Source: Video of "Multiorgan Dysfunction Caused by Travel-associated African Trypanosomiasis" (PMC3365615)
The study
The authors describe one 49-year-old British tourist who fell ill around her return from a 2-week safari in Zambia. Blood films and PCR identified the infection as Trypanosoma brucei rhodesiense, a protozoan parasite transmitted by tsetse flies. The report covers her illness, tests and treatment.

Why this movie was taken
It accompanies the report's still figure of a blood film (thick film, Field's stain, ×400) and shows the parasites as a moving image. It is a single-panel colour light-microscopy view, 768 by 576 pixels, and appears to be a blood preparation from the patient. The paper describes no fluorescent marker, and colours should not be read as reporters. The overall colour tone differs between the first and last frames; the paper does not explain this. Preparation, staining, magnification, time relative to treatment, frame interval and scale are not stated for the movie. The file has 59 frames, about 20 of them distinct; no clock or scale bar is visible in the frames supplied.

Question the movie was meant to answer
What do the trypanosomes in the blood sample look like, and what, if anything, do they do over time?

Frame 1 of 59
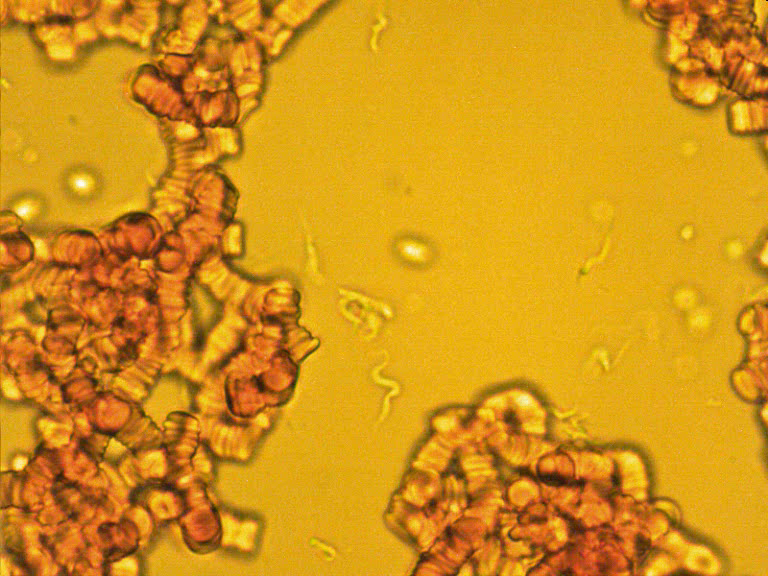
Trypanosoma brucei rhodesiense is living here outside the host's cells, in the plasma between clumped red cells. The slender, wavy bodies in the clear plasma are the parasites: roughly eight or more, some single, some tangled beside the red-cell clumps and possibly touching or dividing. From other work, each bloodstream trypanosome swims with a flagellum attached along its body and free at the anterior tip (PMC3499580); it feeds on plasma glucose and escapes antibodies by switching its variant surface glycoprotein coat. Swimming also helps sweep bound antibody toward the flagellar pocket, where it is taken in (PMC8377397). The parasite in the plasma above the lower red-cell aggregate shows a thin, straight extension, probably such an anterior flagellar end.

The red cells are stacked face to face like coins, in branching rouleaux that merge into dense aggregates. Their intact outlines suggest a fresh wet preparation, since a water-based thick-film stain would lyse them. Rouleaux form when fibrinogen and immunoglobulins help red cells adhere; the acute-phase response and the IgM rise typical of this infection probably contribute, though slide preparation or cold agglutination could too.

Several parasites hold S-shaped or bent postures, consistent with a beating flagellum, but one frame cannot show motility. The movie asks whether they are alive: active swimmers should change shape and place, and perhaps jostle neighbouring red cells, while the stacks otherwise stay put.

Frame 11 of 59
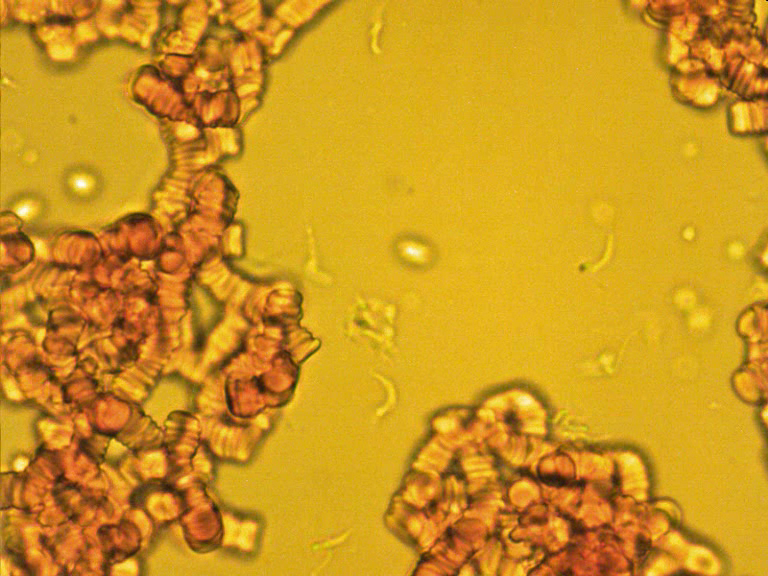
The trypanosomes are alive and beating: their bodies bend while the surrounding red cells barely move. The single parasite below the tangle keeps its S-shaped wave at first, then bends into a smooth arc. The one in open plasma to its right becomes hooked, and the one near the lower edge goes from a compact coil to a longer, straighter body. A second, fainter slender body now lies below that last one, so two parasites may overlap there. Drift or flow would have carried neighbouring cells along, yet the rouleaux stay in place, so the force must come from the parasites. From other work, axonemal dyneins bend the flagellum, and its attachment along the body passes each wave to the elastic microtubule-lined cell.

Net travel is small. The hooked parasite's dark end barely moves while the rest of its body swings, so it may be stuck to the glass. Free cells can also stay put: in work elsewhere, trypanosomes without nearby obstacles kept reversing their beat and tumbled instead of advancing (PMC3499580). The tangle reshuffles but stays together, perhaps through antibody agglutination or simple entanglement; division is not shown.

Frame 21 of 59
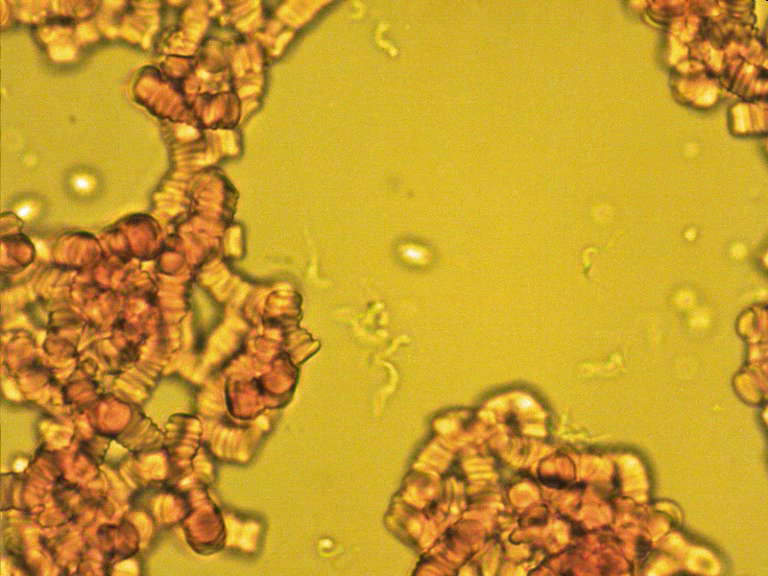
The trypanosomes keep beating, mostly in place, and their shape changes prove reversible: the parasite near the lower edge, which had unfolded, folds back into a compact coil. The one below the tangle goes from an arc to a hook, then to a longer, gently wavy curve. A separate slender body with a bright bent tip now lies between it and the tangle, so they look joined; this is probably a tangle parasite reaching down and overlapping it.

The upper parasite changes from nearly straight to sharply kinked, and a second one comes into view beside it at the border of the red cells, curled into a small hook. It was not visible there before, so it has probably swum in from outside the field or from another depth.

The parasite in open plasma on the right almost vanishes, then returns hooked around the same spot, so it probably swung out of focus. From other work, the cell body rotates as the flagellum beats (PMC3499580), which would carry parts of it through the focal plane. Its return favours tethering, although tumbling on the spot would look similar.

The tangle rearranges and extends projections but does not disperse, while the rouleaux keep their arrangement. Because images repeat, apparent pauses cannot reveal beat rate.

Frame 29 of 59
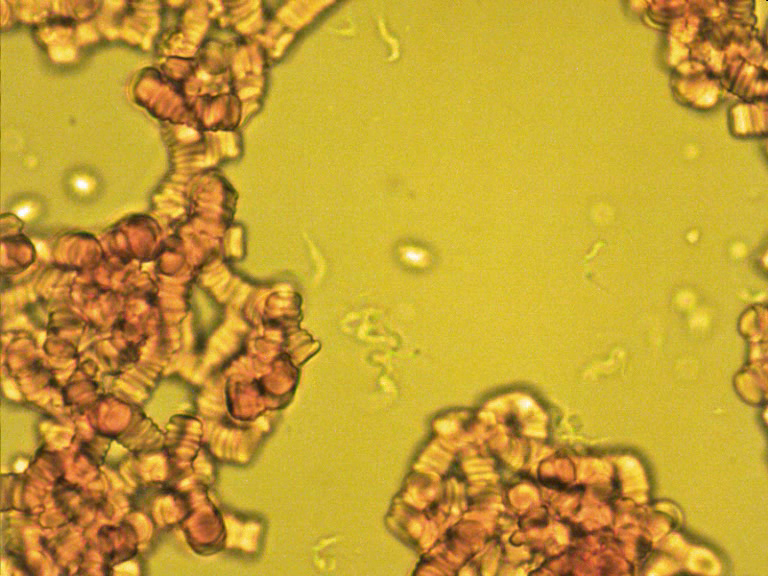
One trypanosome now travels while the others beat without dispersing. The hooked parasite that appeared beside the upper one has moved along the red-cell border by nearly one red-cell width, bending as it goes, while the stacks next to it scarcely shift. Its displacement is therefore probably its own swimming.

At the edge of the lower aggregate, slender bodies first lie low along the red cells, then rise into a looped projection, while the stacks beneath do not visibly shift. These parasites are probably caught at the aggregate's edge, their beating too weak to break the adhesion between red cells; elsewhere, trypanosomes displaced single red cells but could not deform them (PMC3499580).

The parasite in open plasma opens from a hook into an arc, then into a wavy form. The dark dot at its lower end fades and sharpens along with the body, so it is probably the cell's own end rather than a separate particle. That end stays near its place, which is consistent with tethering.

The lower-edge parasite opens into an arc above a bent lower part, which may be its own other end or an overlapping cell, and the kinked upper one straightens. The tangle spreads into wider loops that run into the parasite below, but overlap cannot be told from attachment.

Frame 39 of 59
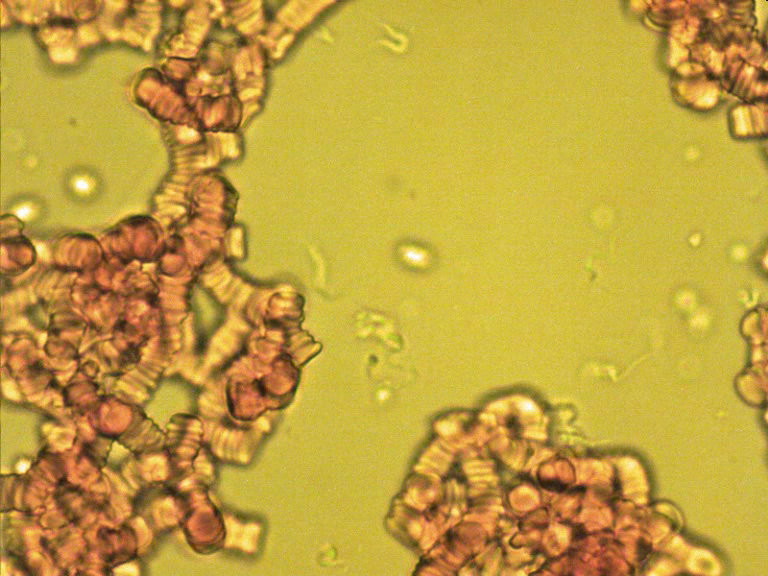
The trypanosomes keep beating, and one again shows how far a held cell can reach. Above the lower red-cell aggregate, the parasite whose thin extension had curled down against its body sends it back out, long and straight, into open plasma, as in the first frames, while its thicker part stays put. The extension is probably the tapering anterior end with its flagellum, whose tip extends freely beyond the body in bloodstream forms described elsewhere (PMC3499580). A similar thin line appears from the parasite beside the rouleaux, above the tangle, and points toward the tangle. At the lower aggregate's edge the looped projection grows into a tall arch.

The travelling parasite moves on along the upper red-cell border, now seen only as a short, blurred body, so it is probably leaving the focal plane. The parasite by the dark dot fades while the dot remains; the dot has shifted sideways by about a third of a red-cell width since the start, more than the red cells beside it, so any hold is not rigid.

The upper parasite folds back into a hook, and the lower-edge one recoils. The tangle draws into a tighter knot, and the parasite below it shrinks to a small bright spot, perhaps its body turned end-on. A gap reopens between them, so their apparent contact was probably overlap or a loose touch. The rouleaux still hold, and no parasite clearly divides.

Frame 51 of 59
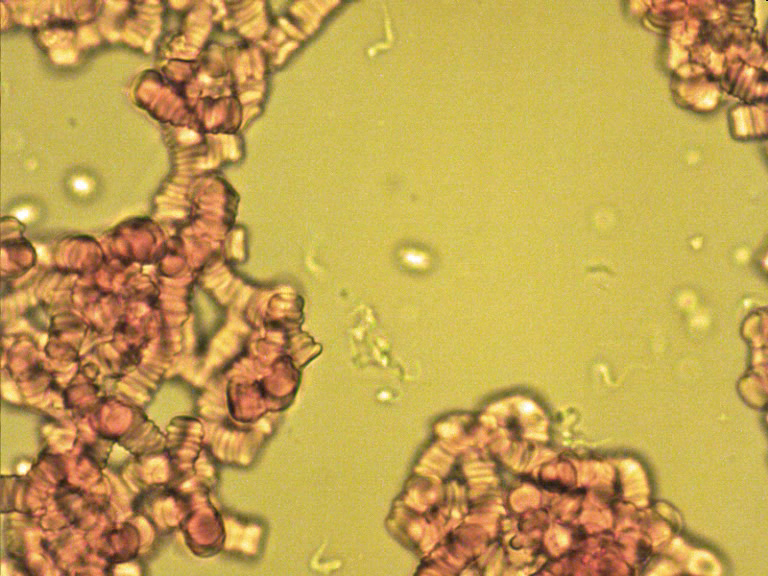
The trypanosomes are still beating around much the same positions, and two of them open up together. The upper parasite goes from a compact hook through an open curve to a long, thin body with a bent end, and the lower-edge one uncoils and reaches upward. The parasite above the lower aggregate bends its body into an S, while its thin extension stays out in the plasma and changes from a straight line to a faint wave. One bend running on from body to extension favours a single cell over two overlapping ones.

The travelling parasite beside the upper red-cell border has disappeared; it may have gone under the stacks or out of focus. The parasite in open plasma forms a long arc, then a short dark bar close to the same site. Its dark dot goes as the body changes, as expected if the dot was the cell's own end seen at another angle; tethering is possible but rests only on the nearly unchanged position.

The tangle loosens and lengthens without releasing an obvious swimmer, while the rouleaux hold. The tone shift also affects empty plasma, so it is not evidence of haemoglobin change.

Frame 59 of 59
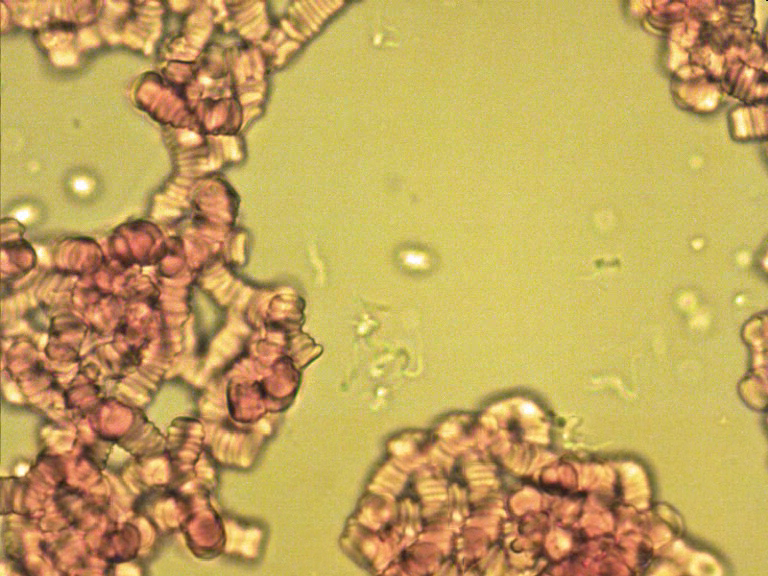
The trypanosomes are still beating, and the tangle now opens wider than at any earlier point I described: its dense column splits into a bright knot and separate loops, with slender bodies reaching out on both sides. The parasite below it unbends from a bright spot toward the loops. The upper cell folds back into a compact bend, the one above the lower aggregate flattens into a long wave with its faint extension turned upward, and the open-plasma cell shows a faint thin extension, perhaps its flagellar end. Loosening without dispersal suggests entanglement or weak agglutination rather than tight fusion of the group.

The lower aggregate has not really gained red cells: its left flank and the plasma beside it are a copy of the previous image pasted in at an offset, with the same stacks appearing twice. The other rouleaux hold. The copied patch also covers the site of the lower-edge parasite, so that cell's disappearance says nothing about its behaviour.

Overall, the movie shows live, motile parasites. Most stay near one place; one moved a short way along the red cells before it was lost, and no clear division is seen.

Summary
Trypanosomes live in the plasma between clumped red cells, and their beating flagella bend their bodies. From other work, dynein motors bend each flagellum, and its attachment along the body turns the beat into a whole-cell wave. In frame 1, parasites lie singly, in a tangle and beside the lower red-cell aggregate. Frames 11–21 show they are alive: the lower-edge cell uncoils and recoils, while others bend into hooks, arcs and waves. From frame 21 to about frame 42, a hooked parasite moves along the upper red-cell border by roughly one and a half red-cell widths, then is lost from view. By frame 29 the tangle loops outward, and parasites at the lower aggregate lift a looped projection. The cell above that aggregate holds out a thin extension at frame 1, curls it down by frame 29, and extends it again at frame 39; at frame 51 it is a faint wave, and the upper and lower-edge cells have lengthened. By frame 59 the tangle is at its widest. Most recognisable parasites keep near their places, through adhesion, entanglement or tumbling, while the rouleaux keep their arrangement. The lower aggregate's late broadening is image duplication, which also hides the lower-edge parasite. Frame times are unknown.

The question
The movie answers the question partly. It shows slender, wavy extracellular parasites, single or grouped (frame 1), that bend and unbend reversibly: the lower-edge cell is compact at frames 1 and 21 and longer at frame 51, and the upper cell changes from kinked (21) to nearly straight (29), long and bent (51), then compact (59). The tangle rearranges throughout. Red cells drift together by no more than about a quarter of a cell width up to frame 55, so active beating is the best explanation. One parasite travels a short distance (21–42), but no division, red-cell entry or long directional swimming is clear. Beat rate, speed and absolute cell size cannot be measured without timing and scale, and shape alone cannot identify the subspecies; PCR did that.

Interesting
1. Several parasites beat with little travel, such as the open-plasma cell, which changes shape around one site (frames 1–59) while its dark end shifts about a third of a red-cell width by frame 39. They may be stuck to glass, weakened by preparation, or tumbling: in work elsewhere, trypanosomes swam best among obstacles spaced like blood cells and kept reversing their beat in open fluid (PMC3499580). The one that travelled here did so along a red-cell border, which fits, but it is a single case. Restricted travel is fairly certain; its cause is not. High-speed, through-focus imaging in coated and uncoated chambers, with and without nearby red cells, would test this.

2. The tangle loosens by frame 59 but never disperses. Antibody agglutination, entanglement or incomplete division could hold it together. Persistence is clear; the cause is uncertain. Washed parasites could be incubated with and without patient immunoglobulin, and DNA and flagellar staining would reveal dividing cells.

3. Red cells form dense rouleaux and aggregates, leaving plasma lanes where parasites beat without visibly breaking the stacks. Fibrinogen and IgM probably contribute, but slide preparation or cold agglutination could too. Rouleaux are clear; their cause is not. Saline dilution, warming, protein measurements and uninfected blood prepared identically would separate these explanations.

